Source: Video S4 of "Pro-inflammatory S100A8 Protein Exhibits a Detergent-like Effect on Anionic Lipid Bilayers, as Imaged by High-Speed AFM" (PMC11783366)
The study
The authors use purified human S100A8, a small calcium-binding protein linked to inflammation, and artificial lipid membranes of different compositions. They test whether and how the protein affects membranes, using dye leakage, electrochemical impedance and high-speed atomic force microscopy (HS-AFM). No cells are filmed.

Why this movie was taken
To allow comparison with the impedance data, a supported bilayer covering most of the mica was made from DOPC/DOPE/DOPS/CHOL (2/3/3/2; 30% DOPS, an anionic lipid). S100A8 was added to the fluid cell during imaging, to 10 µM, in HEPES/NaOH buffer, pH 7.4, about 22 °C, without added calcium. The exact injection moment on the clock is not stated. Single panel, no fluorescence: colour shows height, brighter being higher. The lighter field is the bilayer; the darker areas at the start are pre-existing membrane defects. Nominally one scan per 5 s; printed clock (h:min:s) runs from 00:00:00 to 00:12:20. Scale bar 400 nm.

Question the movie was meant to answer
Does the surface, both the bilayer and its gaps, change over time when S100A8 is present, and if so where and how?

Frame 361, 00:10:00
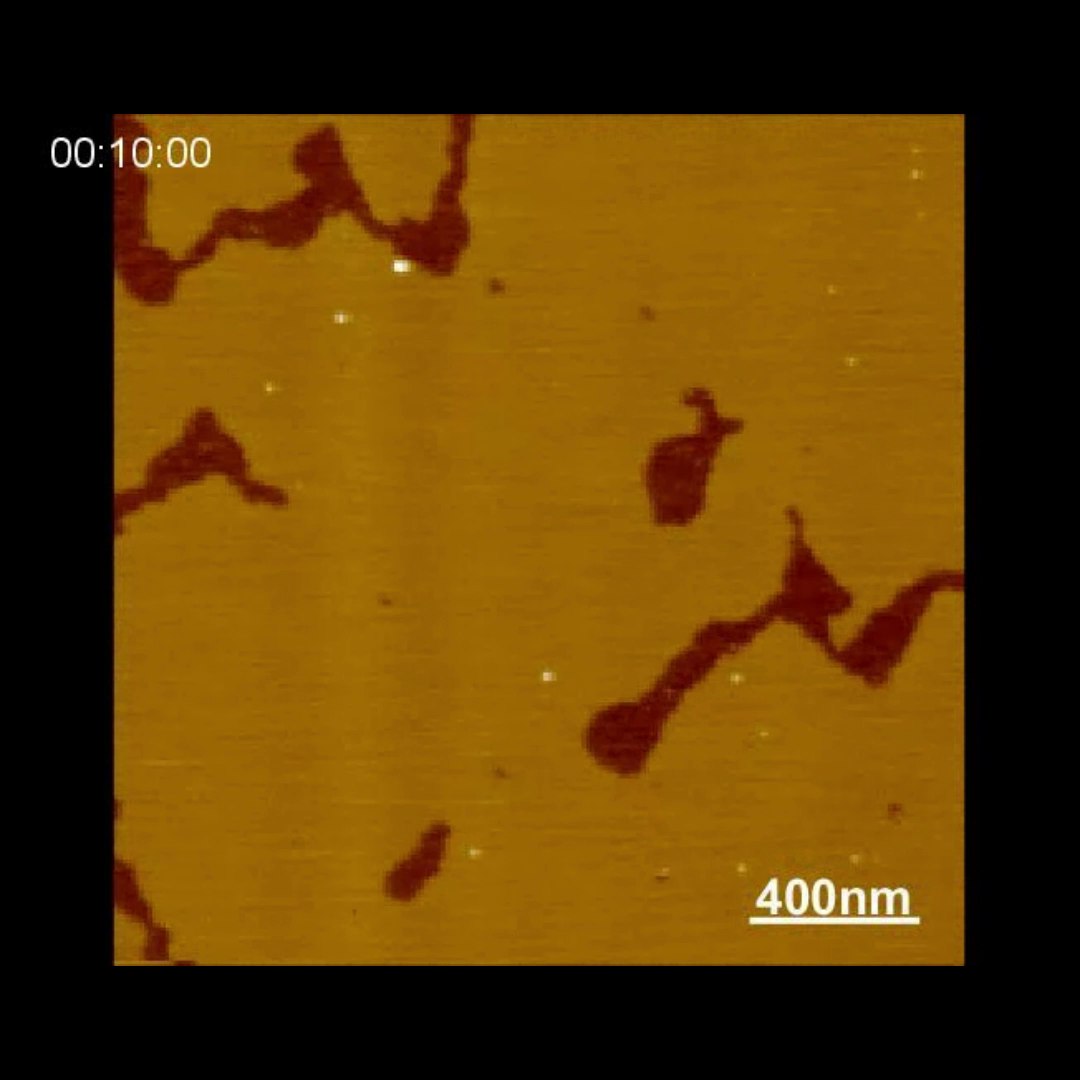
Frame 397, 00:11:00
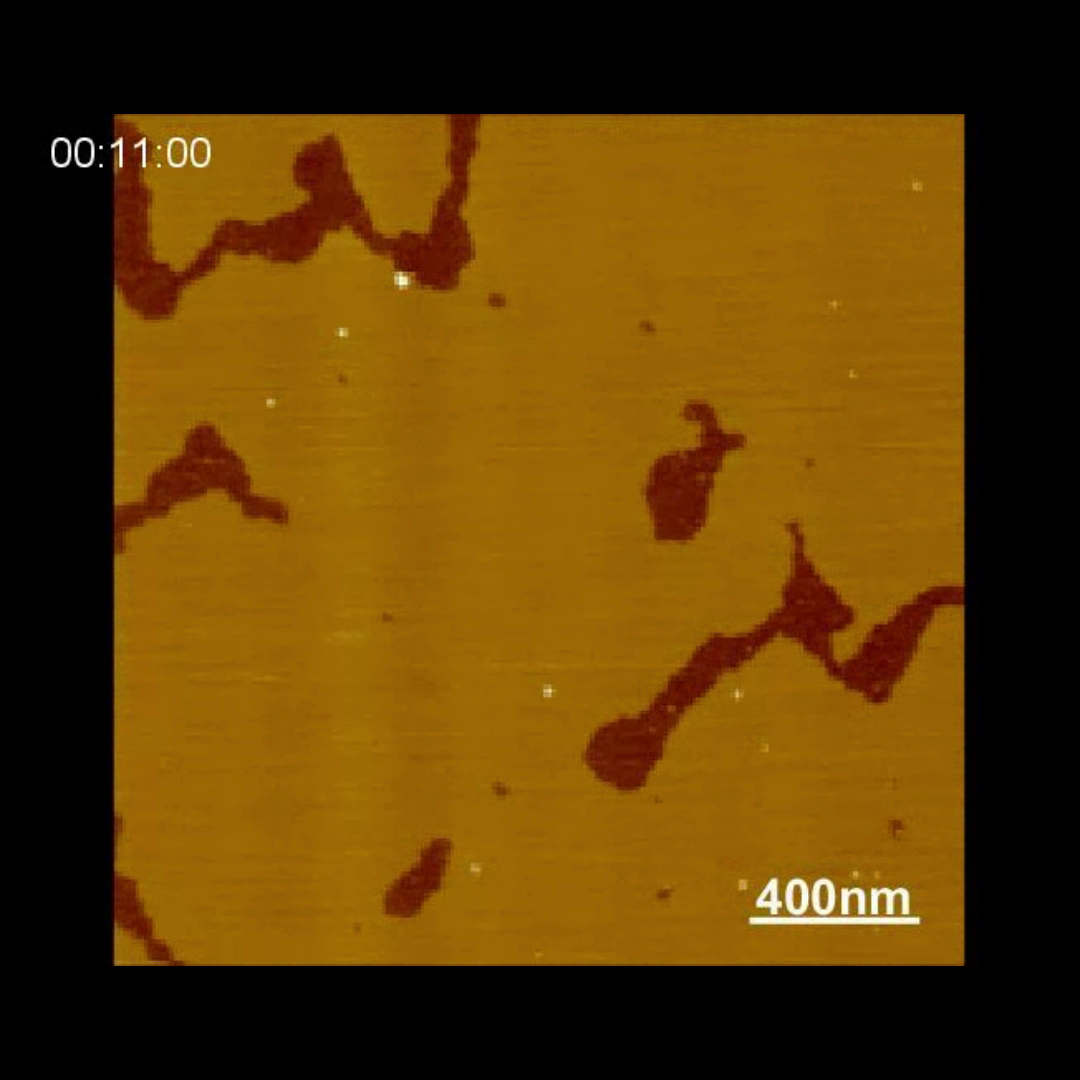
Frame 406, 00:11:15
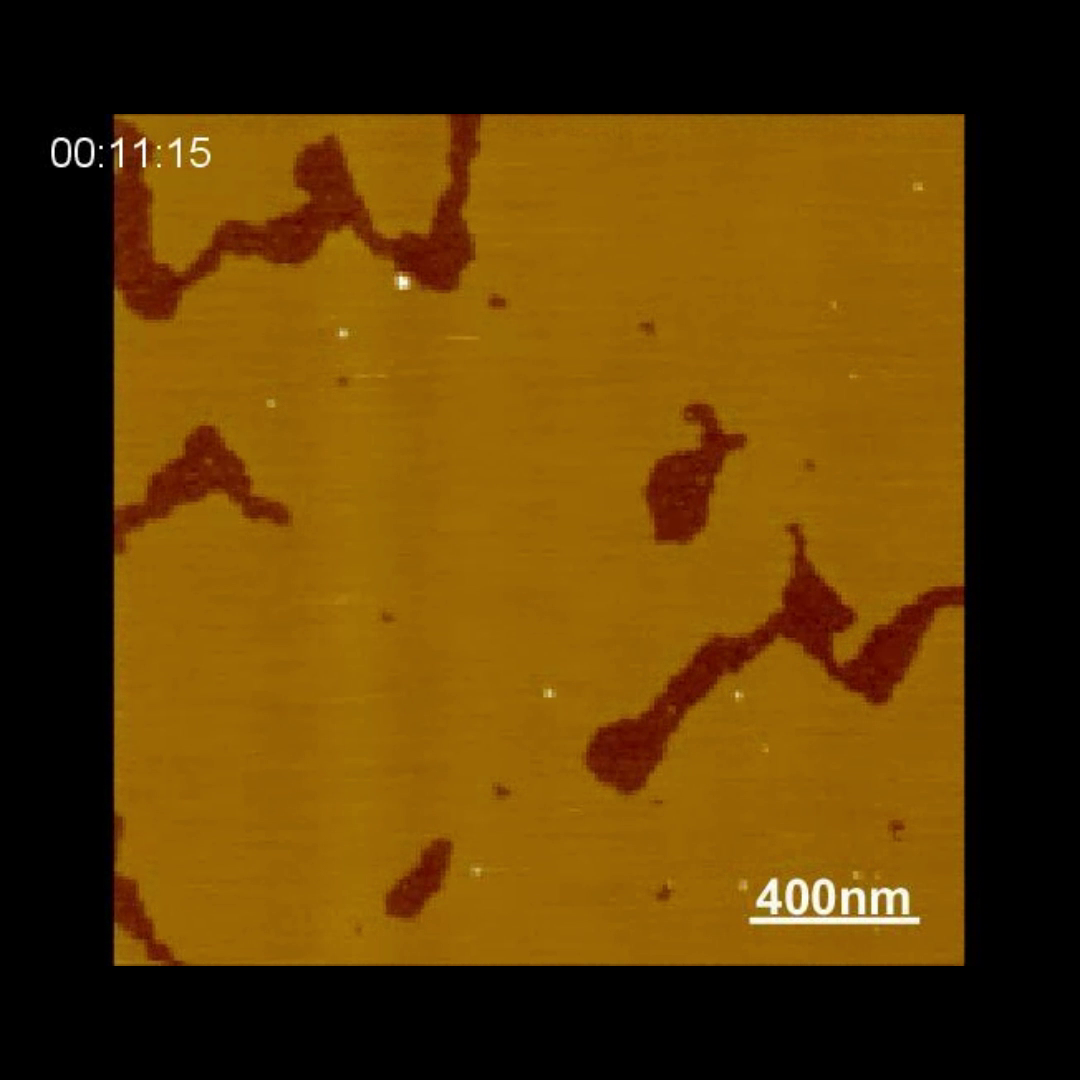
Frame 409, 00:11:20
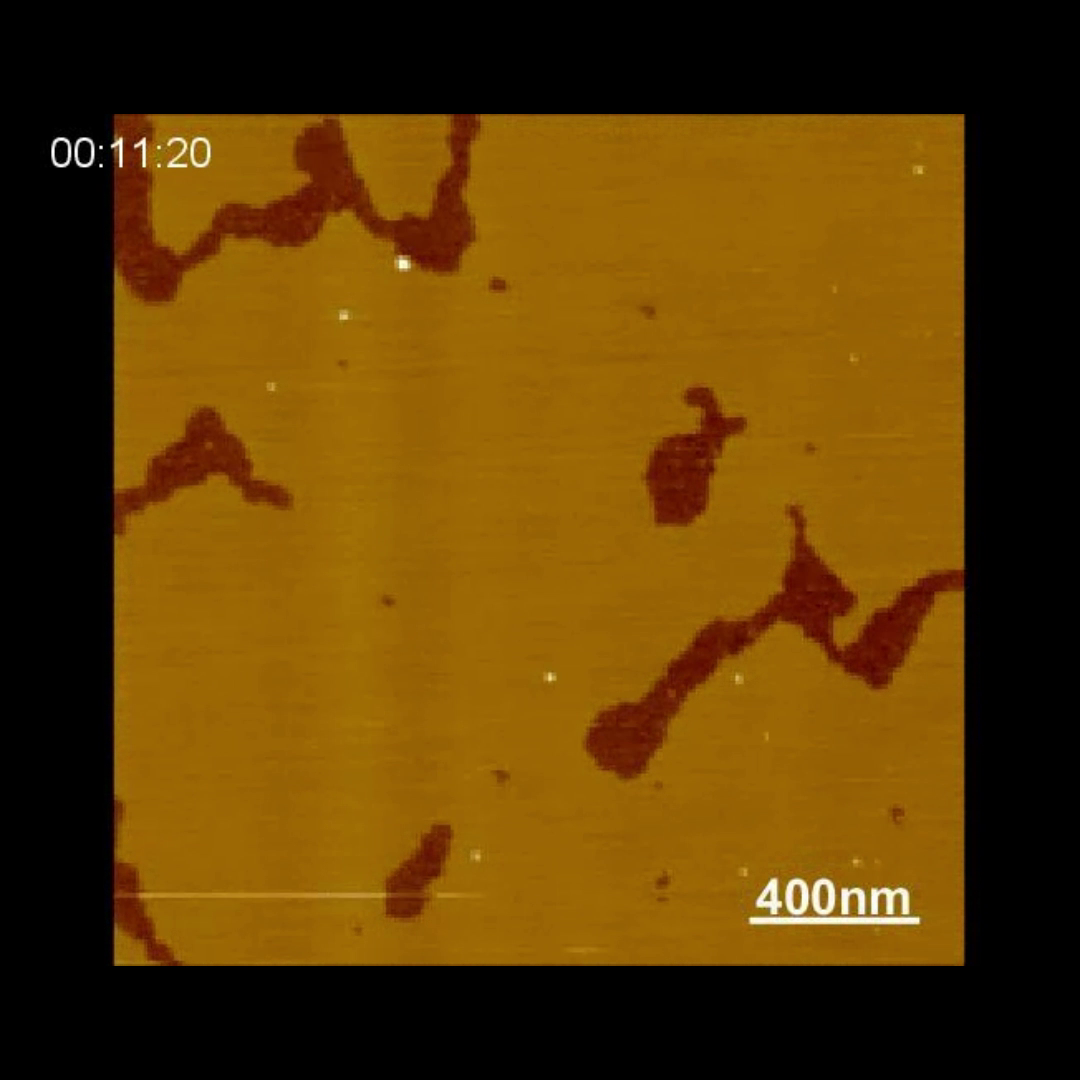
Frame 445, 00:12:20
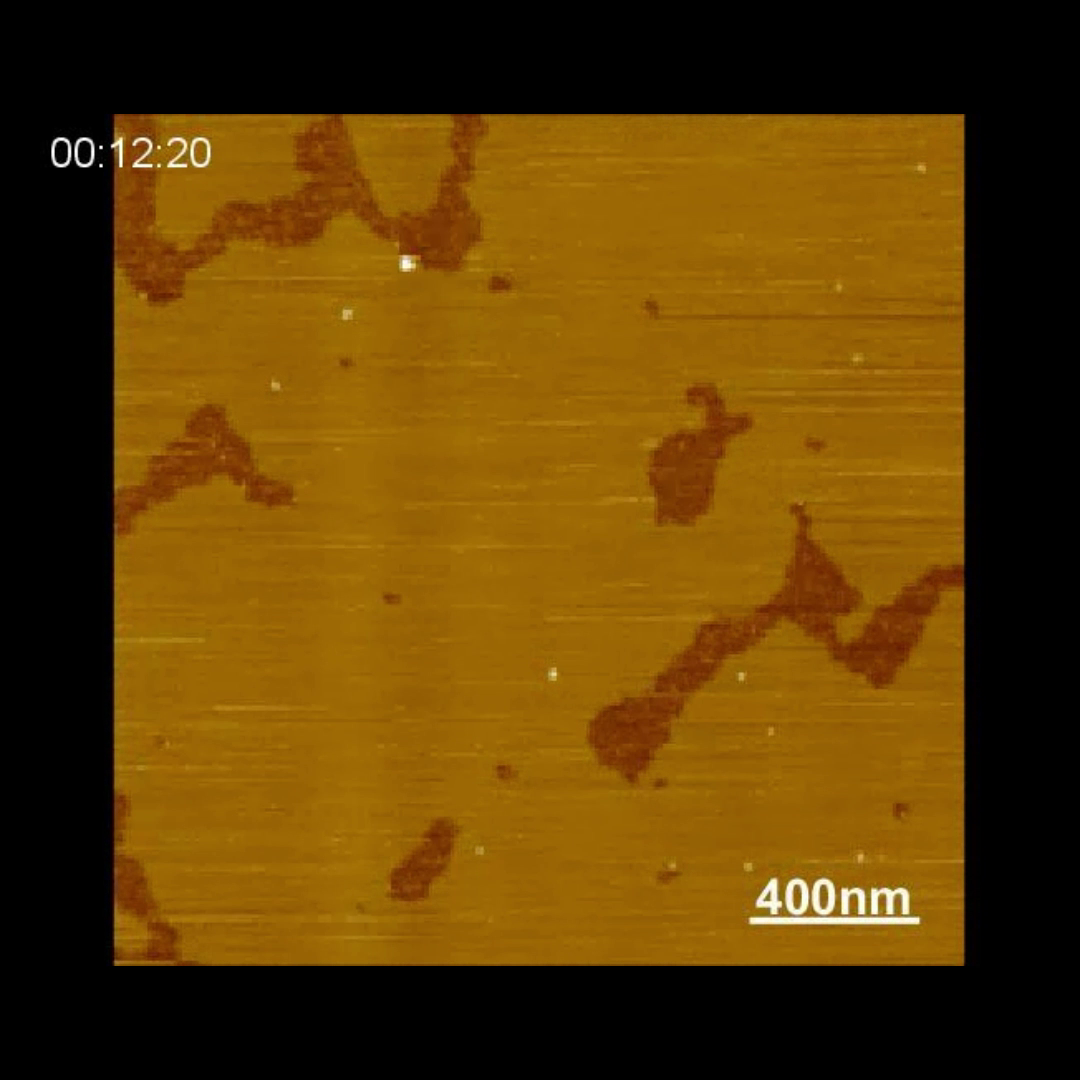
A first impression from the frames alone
Mica filling accelerates late and is nearly uniform across wide lobes and thin channels. Seen: gap floors creep up from about 00:08:40, step at 00:09:45, hold, then climb from about 00:10:50, with the largest change after 00:11:20. All gaps rise together and no fronts spread from edges. Established: simple adsorption from a constant bulk concentration onto an empty surface is fastest at the start and slows as sites fill. Inference: a late acceleration suggests cooperative adsorption, slow oligomerisation in solution, slow conversion to a sticky form, or concentration still rising after poor mixing. Uniformity argues against edge-nucleated growth or lipid spreading.

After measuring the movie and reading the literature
Protein fills membrane gaps late, at accelerating pace
In one movie the floors of all five tracked membrane gaps appear to rise together and faster and faster after about eight minutes, as expected if protein collects there, but the cause of the acceleration is untested, one jump coincides with a microscope disturbance, and the source paper already plots delayed filling for two other membranes.

What cannot be tested comes first: there is no buffer-only run, stirred injection, concentration series or record of tapping amplitude, so the cause of the acceleration stays open.

What is seen. The gap floors are mica exposed through defects in an anionic bilayer. In 5 of 5 tracked gaps of this one movie, floor brightness relative to bilayer first falls, stays flat until about 7:50, then rises: slowly from 8:00, by one jump at 00:09:45, hardly at all until 10:40, then at 7.7, 16.9 and 23.9 units per minute in successive windows. A Langmuir curve fits no better than a line; quadratic and exponential fit equally well. The gaps gain 21.5-26.6 units each, with nearly flat profiles beyond the blurred rim. Uniformity is approximate: the peaked and top gaps lead and final values differ by about 8 units.

Artefact checks. Six bilayer particles keep their brightness and small pits do not become shallower in the late rise, so colour scaling does not explain it. The jump is different: it falls on a displacement of the field, and pits lose 17% of depth against 21% for the gaps. I would not read the jump as biology. Streaks on the bilayer correlate with late floor height (rho 0.63, but 0.28 after detrending), so force drift is not ruled out.

Other movies. Delayed filling is present in 2 of 3; S3 is too short. Acceleration was not fitted in S1 or S2. S1 speaks against general uniformity, as its grain starts at the upper-left rim. It also shows that the reading depends on the tip: grain vanishes during a feedback disturbance at 12:35 and is back by 12:45. S2 has a step at its own disturbance.

Interpretation. Protein accumulation after a delay is likely. The plainest reason for acceleration is a concentration still rising at the scanned spot, mixed with changing tip force; the authors themselves say local concentration cannot be controlled. Cooperative adsorption is neither shown nor excluded. Slow oligomerisation has little support: the known aggregates formed over 65 h at 37 °C.

Source paper. It reports accumulation on mica in Video S4 at 12 minutes and beyond, Figure 6 shows the lighter floors at 720 s, and Figure 4 plots delayed contrast loss for the other two lipids. New here are only the S4 rate curve, the comparison of five gaps and the link of the jump to a disturbance. Interest is low.

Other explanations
Cooperative or self-templated adsorption, about 0.15-0.2. For: Langmuir at constant concentration is rejected, exponential fits. Against: quadratic fits equally well; force not controlled; S1 fills unevenly. Not excluded.
Slow oligomerisation in solution, about 0.08. For: S100A8 forms spherical aggregates averaging 4.7 nm. Against: after 65 h at 37 °C; the source reports no significant structural change over 4 h at room temperature, which does not itself test oligomers.
Instrumental drift as sole cause of the late rise, about 0.15. For: S1 reversal, steps at disturbances, the unexplained early deepening of floors, streak correlation. Against: pits do not follow the late rise; S2 ends inverted and grainy. As the main cause of the 00:09:45 jump alone: about 0.8, since pits lose a similar fraction (17%) as gaps (21%).
Lipid spreading or edge-nucleated growth, about 0.05 in S4. Against: nearly flat edge profiles, resolution limit 10 nm. For: S1 does start at a rim, which may be scan-direction dependent.
Colour rescaling, about 0.03. Against: particle controls.

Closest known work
Nearest, opened: PMC11783366 (source). Same protein, movie and delayed mica filling, with heights plotted for two other lipids. Left as new: only the rate curve for S4, the comparison of five gaps, and the link of the jump to a disturbance.
PMC11066842 (opened, passages only): S100A8 spherical aggregates averaging 4.7 nm, two-phase ThT kinetics, short or no lag; differs in 37 °C, tens of hours, imaging in air.
Seen only as search abstracts, not opened: PMC7496922 (the HS-AFM tip can disrupt streptavidin-biotin binding), PMC4324961 (real-time HS-AFM of cytochrome c adsorption on an electrode), PMC11853711 (cooperativity model for solid-binding peptides). These are leads, not tests.

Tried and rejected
First measurement included the black border (false tenth percentile of 0); fixed by cropping. Drift chaining across 9:45-9:50 misaligned the controls (discarded), redone directly. The static bilayer band as gain monitor varied 0.49-1.13, including a fall to 0.36 at the 585 s scan, and was not usable; it neither clears nor proves a gain change. Automatic S1 contrast is unreliable (tilted baseline, changing colours): it stays near 110 until about 11:30, whereas the paper plots a fall already at 600 s.
A link between floor rise and an end of gap widening was considered and dropped: with a fixed threshold the linked gap levels off at about 450 s, but half-height masks over the whole field keep growing after the jump (53480 to 66696 px, a check, partly changed by field and threshold), and small pits widen late (median 83.5 to 110 px). Late per-gap masks are frozen from scan 135; masks redrawn for each scan give the same floor level at 730 s.

